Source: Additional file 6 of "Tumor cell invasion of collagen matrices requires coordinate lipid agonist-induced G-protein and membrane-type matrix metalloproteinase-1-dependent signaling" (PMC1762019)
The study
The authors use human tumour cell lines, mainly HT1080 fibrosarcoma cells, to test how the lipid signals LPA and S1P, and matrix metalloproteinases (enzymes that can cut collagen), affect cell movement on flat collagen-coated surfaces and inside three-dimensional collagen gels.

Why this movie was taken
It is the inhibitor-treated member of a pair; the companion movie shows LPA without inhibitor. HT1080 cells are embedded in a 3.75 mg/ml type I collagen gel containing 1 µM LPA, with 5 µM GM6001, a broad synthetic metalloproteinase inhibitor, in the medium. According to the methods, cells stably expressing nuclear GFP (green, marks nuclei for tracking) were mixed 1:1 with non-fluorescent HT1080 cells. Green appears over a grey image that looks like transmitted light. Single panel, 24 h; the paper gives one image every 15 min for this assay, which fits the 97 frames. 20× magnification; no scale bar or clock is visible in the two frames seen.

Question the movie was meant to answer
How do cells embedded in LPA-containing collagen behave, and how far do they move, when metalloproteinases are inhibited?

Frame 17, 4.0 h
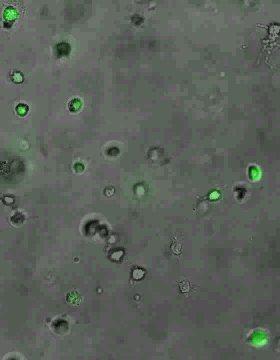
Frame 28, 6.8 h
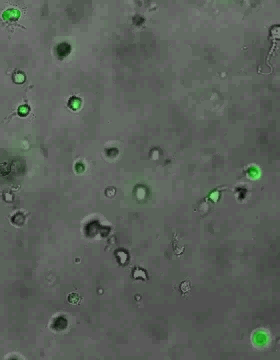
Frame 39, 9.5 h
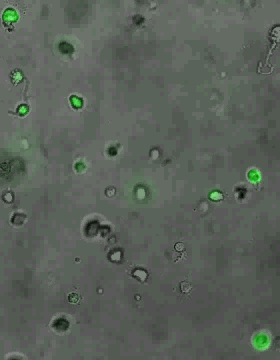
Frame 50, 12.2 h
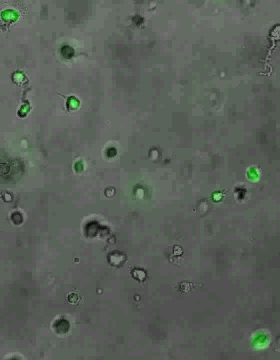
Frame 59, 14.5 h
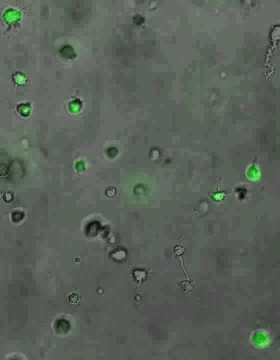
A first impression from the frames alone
Three arms appear together, and only the one beside a neighbour survives. Seen: the cell is round at 6.0 h. By 6.8-7.5 h it has three arms spread widely around it: one toward the upper GFP cell and two pointing away on either side. One free arm is gone by about 8.8 h, and the other shortens and is gone by about 10.2 h. The arm lying beside the neighbour lasts to 12.5-13 h. Inference: the arms may compete for membrane, actin or adhesion proteins, and contact with a neighbour or with collagen tensed between the cells could stabilise one of them. This differs from simple cycling because siblings born together have very different lifetimes. A firmer fibril on that side by chance would look the same.

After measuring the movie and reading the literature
Longest-lived cell arm runs beside a neighbour
In one collagen-trapped tumour cell that put out three arms at nearly the same time, the arm running past a neighbouring cell lasted longest, but in the same movie another arm that touched a neighbour was lost within about half an hour and another cell kept an arm for ten hours with no neighbour in view.

HT1080 cells held in dense collagen with an MMP inhibitor barely move their bodies, but keep throwing out and withdrawing arms. The first reader picked one cell that made three arms, of which only the one beside a neighbour lasted, and suggested that the neighbour stabilised it. The tests that claim most needs (a blind census, depth, collagen and adhesion imaging) are missing, so its cause is untested.

The event itself is real, once, in one cell. The cell is round at frames 23-24 and carries three arms by frames 28-29. The lower-right arm lasts about 1.5-1.75 h, the lower-left about 3.5-3.75 h and the upward arm about 6.5-6.75 h. The shorter-lived two visibly shorten while the cell body stays sharp, so they retracted rather than left focus. The arms start within about 45 min rather than at once. The lower-left arm reaches the image border, so its surroundings are unknown. The upward arm slides past the neighbour's flank and overshoots it, perhaps at another depth.

The neighbour explanation is not supported as a rule. With one cohort, the neighbour-side arm would be longest by chance one time in three. Of two clear neighbour-directed arms, one lasted: in the lower-right pair an arm reaches its neighbour at frames 59-60 and is detached and shrinking by 61-62. A third, faint bridge was also short. At the top right, a cell makes two parallel arms; one is gone within about two hours, and the other lasts about ten hours with no neighbour in view.

Some counts go the other way. Of nine arms with no visible neighbour that I timed by eye, eight were shorter-lived than the focal arm. One long arm of three beside neighbours against one of nine without is too few to separate, and the tally was not blind. The ten-hour arm's cell is cut by the frame edge. A modest neighbour effect is therefore not excluded.

Competition between siblings is also weakly supported: the three coexist for about 1.5 h, and a fourth arm grew and retracted while the upward arm remained.

The best reading, inferred, is ordinary extend-and-retract cycling with very uneven lifetimes. The source paper's text and Figs 7 and 8 report nuclear movement, not arms. The nearest paper opened, PMC2764386, already describes on-the-spot cycling in collagen; arms persisting under protease inhibition (PMC10605924) and winner/loser protrusions (PMC7265309) are also published. What is left is one well-seen example, with no new rule.

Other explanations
(a) Neighbour contact, or collagen tensed between the two cells, stabilises the arm: about 15%. For: the up arm runs beside the neighbour for about 6 h; the neighbour sends short processes towards it (frames 37-38, 50); 8 of 9 arms with no visible neighbour were shorter. Against: the arm overshoots the flank, depths may differ, the other clear contact lasted about 30 min, and a 10 h arm had no visible partner. Untested: no adhesion or collagen signal.
(b) Competition between sibling arms for membrane, actin or microtubules: about 10%. For: one arm of three remains, and winner/loser protrusions are documented in dendritic cells (PMC7265309). Against: the three coexist for about 1.5 h, a fourth arm grows while the survivor persists, and the survivor does not visibly lengthen (its length could not be measured while it overlapped the neighbour).
(c) A pre-existing fibre track or gap on that side: treated as one way in which local matrix sets lifetime, within the best reading. Later arms return to the lower-left sector (about 200-250 deg), which would fit. Against it: no later long arm returned along the upward track. No fibres were imaged.
(d) Focus or depth artefact: under 5% for the disappearance, because the free arms shorten progressively while the body is unchanged. Depth does make contact unprovable.

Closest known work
Nearest: PMC2764386 (passages read): fibroblasts in collagen continuously retract existing protrusions and form new ones with almost no migration. Same on-the-spot cycling; differs in cell type, no MMP inhibitor, and no sibling or neighbour comparison in the passages read.
PMC4589685 (passages read): HT-1080 in collagen; Marimastat essentially confines cells to their void at 2.5 mg/ml, and protrusion orientation follows fibre alignment. Same cell line and arrest; no comparison of arms with and without a neighbour in the passages read.
PMC10605924 (passages read): long arms that extend and retract in collagen and remain abundant under protease inhibitors; spheroids of other cancer lines.
PMC3857815 (passages read): HT-1080 in synthetic gel; GM6001 blocks migration, and secondary protrusions split and are retracted.
PMC7265309 (passages read): 'winner' and 'loser' protrusions in dendritic cells; the closest sibling-competition mechanism, but in migrating immune cells.
Other hits were seen only as abstracts; none reports neighbour-stabilised arms in MMP-inhibited HT1080.
Left as new: only one example of sibling arms with unequal lifetimes in an MMP-inhibited HT1080 cell; no new rule.

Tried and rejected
Automated arm reach: usable for lower-left and lower-right arms; saturates for the up arm and fails in the downward sector. Focus or drift as the cause of arm loss: rejected. A repeat in S5: one long process beside a GFP cell for hours, but on a migrating cell, so not counted. A blind census of all arms was not made; the 12-arm tally is by eye and unblinded, and some of those arms were viewed only at every second frame. Two searches for sibling competition and neighbour contact found no direct match.

